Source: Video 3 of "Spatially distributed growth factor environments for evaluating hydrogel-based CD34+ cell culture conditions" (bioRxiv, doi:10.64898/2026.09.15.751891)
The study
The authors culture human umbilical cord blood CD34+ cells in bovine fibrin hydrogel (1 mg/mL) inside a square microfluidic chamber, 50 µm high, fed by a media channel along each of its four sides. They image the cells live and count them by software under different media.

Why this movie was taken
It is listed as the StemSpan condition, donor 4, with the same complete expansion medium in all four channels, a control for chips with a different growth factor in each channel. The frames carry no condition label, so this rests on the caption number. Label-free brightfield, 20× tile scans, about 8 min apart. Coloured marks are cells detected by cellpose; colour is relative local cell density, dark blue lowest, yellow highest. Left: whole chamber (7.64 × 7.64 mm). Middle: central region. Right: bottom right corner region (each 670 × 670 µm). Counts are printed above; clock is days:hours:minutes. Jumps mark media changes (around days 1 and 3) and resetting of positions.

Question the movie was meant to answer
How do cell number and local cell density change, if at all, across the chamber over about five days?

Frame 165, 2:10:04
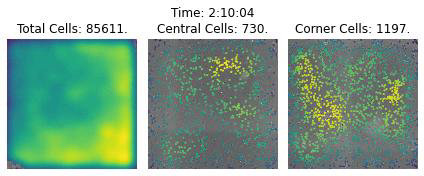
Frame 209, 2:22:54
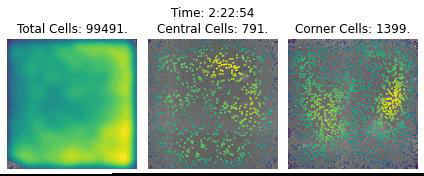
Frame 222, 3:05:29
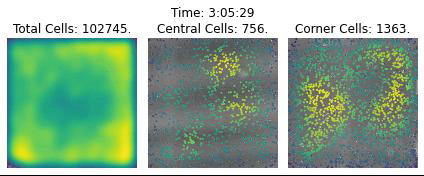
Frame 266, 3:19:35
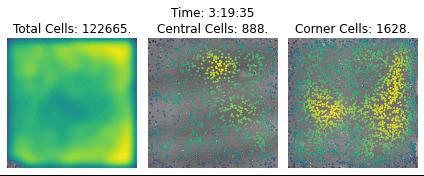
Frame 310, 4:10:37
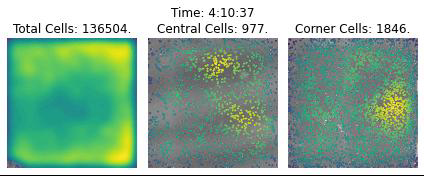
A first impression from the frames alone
The centre falls behind and nearly stops, while a corner at twice its density keeps adding cells at an undiminished rate. The corner-to-centre ratio is 1.4 at the start, about 1.5 through 2:08, about 1.75 to 1.8 from 2:22:54 to 3:19:35, and 2.08 at the end. From 4:00:35 to 5:00:24 the centre goes from 975 to 996, while the corner goes from 1,690 to 2,067, about 16 cells/h and at least its earlier absolute rate. Crowding predicts the opposite order. Known: cytokines and nutrients must diffuse about 3.8 mm to the middle. Inference: outer cells consume a factor before it reaches the interior, and the pause in divergence after the day-3 change fits partial relief. Outward migration or central under-detection under uneven lighting could also contribute. The lag predates that lighting.

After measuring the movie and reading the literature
Blood progenitors multiply less far from the medium
In one thin gel chip fed only from its four sides, blood progenitor cells in the middle increased about 3.4-fold in five days against 4.8-fold for the whole chip and about 8-fold at one hand-counted edge spot, a lag that opened mainly after the first day.

This rests on one chip from one donor, and no solute, division or death was measured by position; the cause is therefore inferred.

Cells in the middle did fall behind. From counts read in every frame, the central region grew about 3.4-fold, the corner 5.3-fold and the whole chamber 4.8-fold. The first reader's numbers are right, but two phrases are not. The centre does not stop: at 96-120 hours it gains 0.28% per hour against 0.51% for the chamber and 0.72% for the corner. The corner is 'undiminished' only in cells per hour; per cell it slows fourfold.

The corner is also a poor comparison. Its box had a cell-poor patch on day 1, and the channels stop short of the corners. Its share of the chamber total stays nearly constant while the centre's share falls by a quarter. Decoding the density colours shows growth graded with distance from the edge by day 5. All four sides end above the centre, but at 74 hours only three did, and the left side jumped at a repositioning.

Poor detection is not the cause. The authors hand-counted this chip: 63 to 268 in the centre, 88 to 707 at the right edge, with no lag in the first period. The software missed more cells at the edge than in the centre by the end.

Limited exchange with the side channels fits best. Dense edge cells outgrow sparse central ones, which local crowding would not give. Stains also failed to reach the middle of fixed sister chips. Whether cytokine decay, cytokine or glucose consumption, or waste is responsible is open; the authors' model produces a trough without consumption. Outward migration remains possible.

On the map, divergence stopped after the day-3 medium change and resumed about a day later. Against reading this as rescue by feeding: it only slowed after the day-1 change, it slowed again late without feeding, the gradient chip diverged fastest after feeding, and feeding always coincided with moving the chip.

The paper already plots the main effect in Figures 2B, 4 and S3, although its text calls control profiles symmetrical and proliferation present everywhere. The nearest independent work shows tumour cells thriving near, and dying far from, the single opening of a thin chamber. All that might be new is the timing relative to feeding, which needs more chips, with medium changed without moving them.

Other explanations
1. Central under-detection or banded lighting: about 0.03. Hand counts match cellpose centrally under that lighting (202 vs 204; 268 vs 259); the edge is under-counted at the end (707 by hand vs 615), so the gap is understated.
2. Net outward migration: about 0.2 as main cause, likely partial. Video 1 shows packing at the boundary. The authors say their tracking interval and out-of-plane movement limit it. Neither I nor they measured net drift in this chip.
3. Central death rather than slower division: not separable by counts. The text gives viability near 98% for this chip, while Fig 3B shows small objects at roughly 6% of the total by eye; neither is resolved by position. This would be a form of exchange limitation.
4. Seeding bias: the lower right is dense from frame 1 and explains part of the starting ratio, not the later fold gradient.
5. Local crowding: does not fit the spatial order, but per-cell growth falls everywhere with time, so a chamber-wide density, ageing or differentiation effect is present.
6. Reset artefact: at the day-3 reset the central count falls 827 to 772 while the corner holds (1409 to 1411), yet hand counts show no central fall (197, 202). So part of the 1.70-to-1.83 step is technical. Within-period slopes are not affected by the step.

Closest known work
Source preprint 10.64898/2026.09.15.751891 (opened): the effect is plotted in Figs 2B, 4 and S3.
Nearest independent paper: PMC8050328 (opened), Gilmore 2021. In a thin chamber with one opening, uniformly seeded 4T1 tumour cells become dense near the opening and sparse far away through proliferation, death and migration; whether medium is refreshed affects the disk. Same: distance from a supply opening sets local cell number in a live-imaged thin chamber. Differs: tumour cells, a measured hypoxia gradient, cells die far away.
PMC10138276 (opened): stem cells in a 3.5 mm gel; simulated growth factors fall with depth, glucose stays uniform, lactate may contribute. Differs: marker loss, not counts; survival similar with depth.
PMC4562642 (opened): secreted TGF-beta1 restrains cord-blood progenitor expansion and dilution relieves it. Differs: no spatial data.
PMC11774591 (abstract only): theory of solute limits in 3D constructs on chips.
Left as possibly new: only the timing of the lag relative to feeding in this cell type, from one chip.

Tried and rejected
'Corner is exceptional': rejected; corner/total stays 13.1-13.8 per thousand while centre/total falls 9.4 to 7.1. 'Lag from day 1': hand counts show none in period 1, though the map and centre/chamber slope show a small one. 'Centre stops': slope above zero at 96-120 h. Two-parameter calibration of the colour map: unstable, replaced by an assumed floor and checked at floors 0, 0.2, 0.35. Gradient chip as a negative control: rejected, different layout and falling counts. Oxygen as default: downgraded. Pause after both changes: narrowed to the day-3 change. Correction: my first submission quoted about 4% scatter for central counts; that number belonged to another series (gradient corner), and the correct value is 2.0%. First OCR run gave no output.

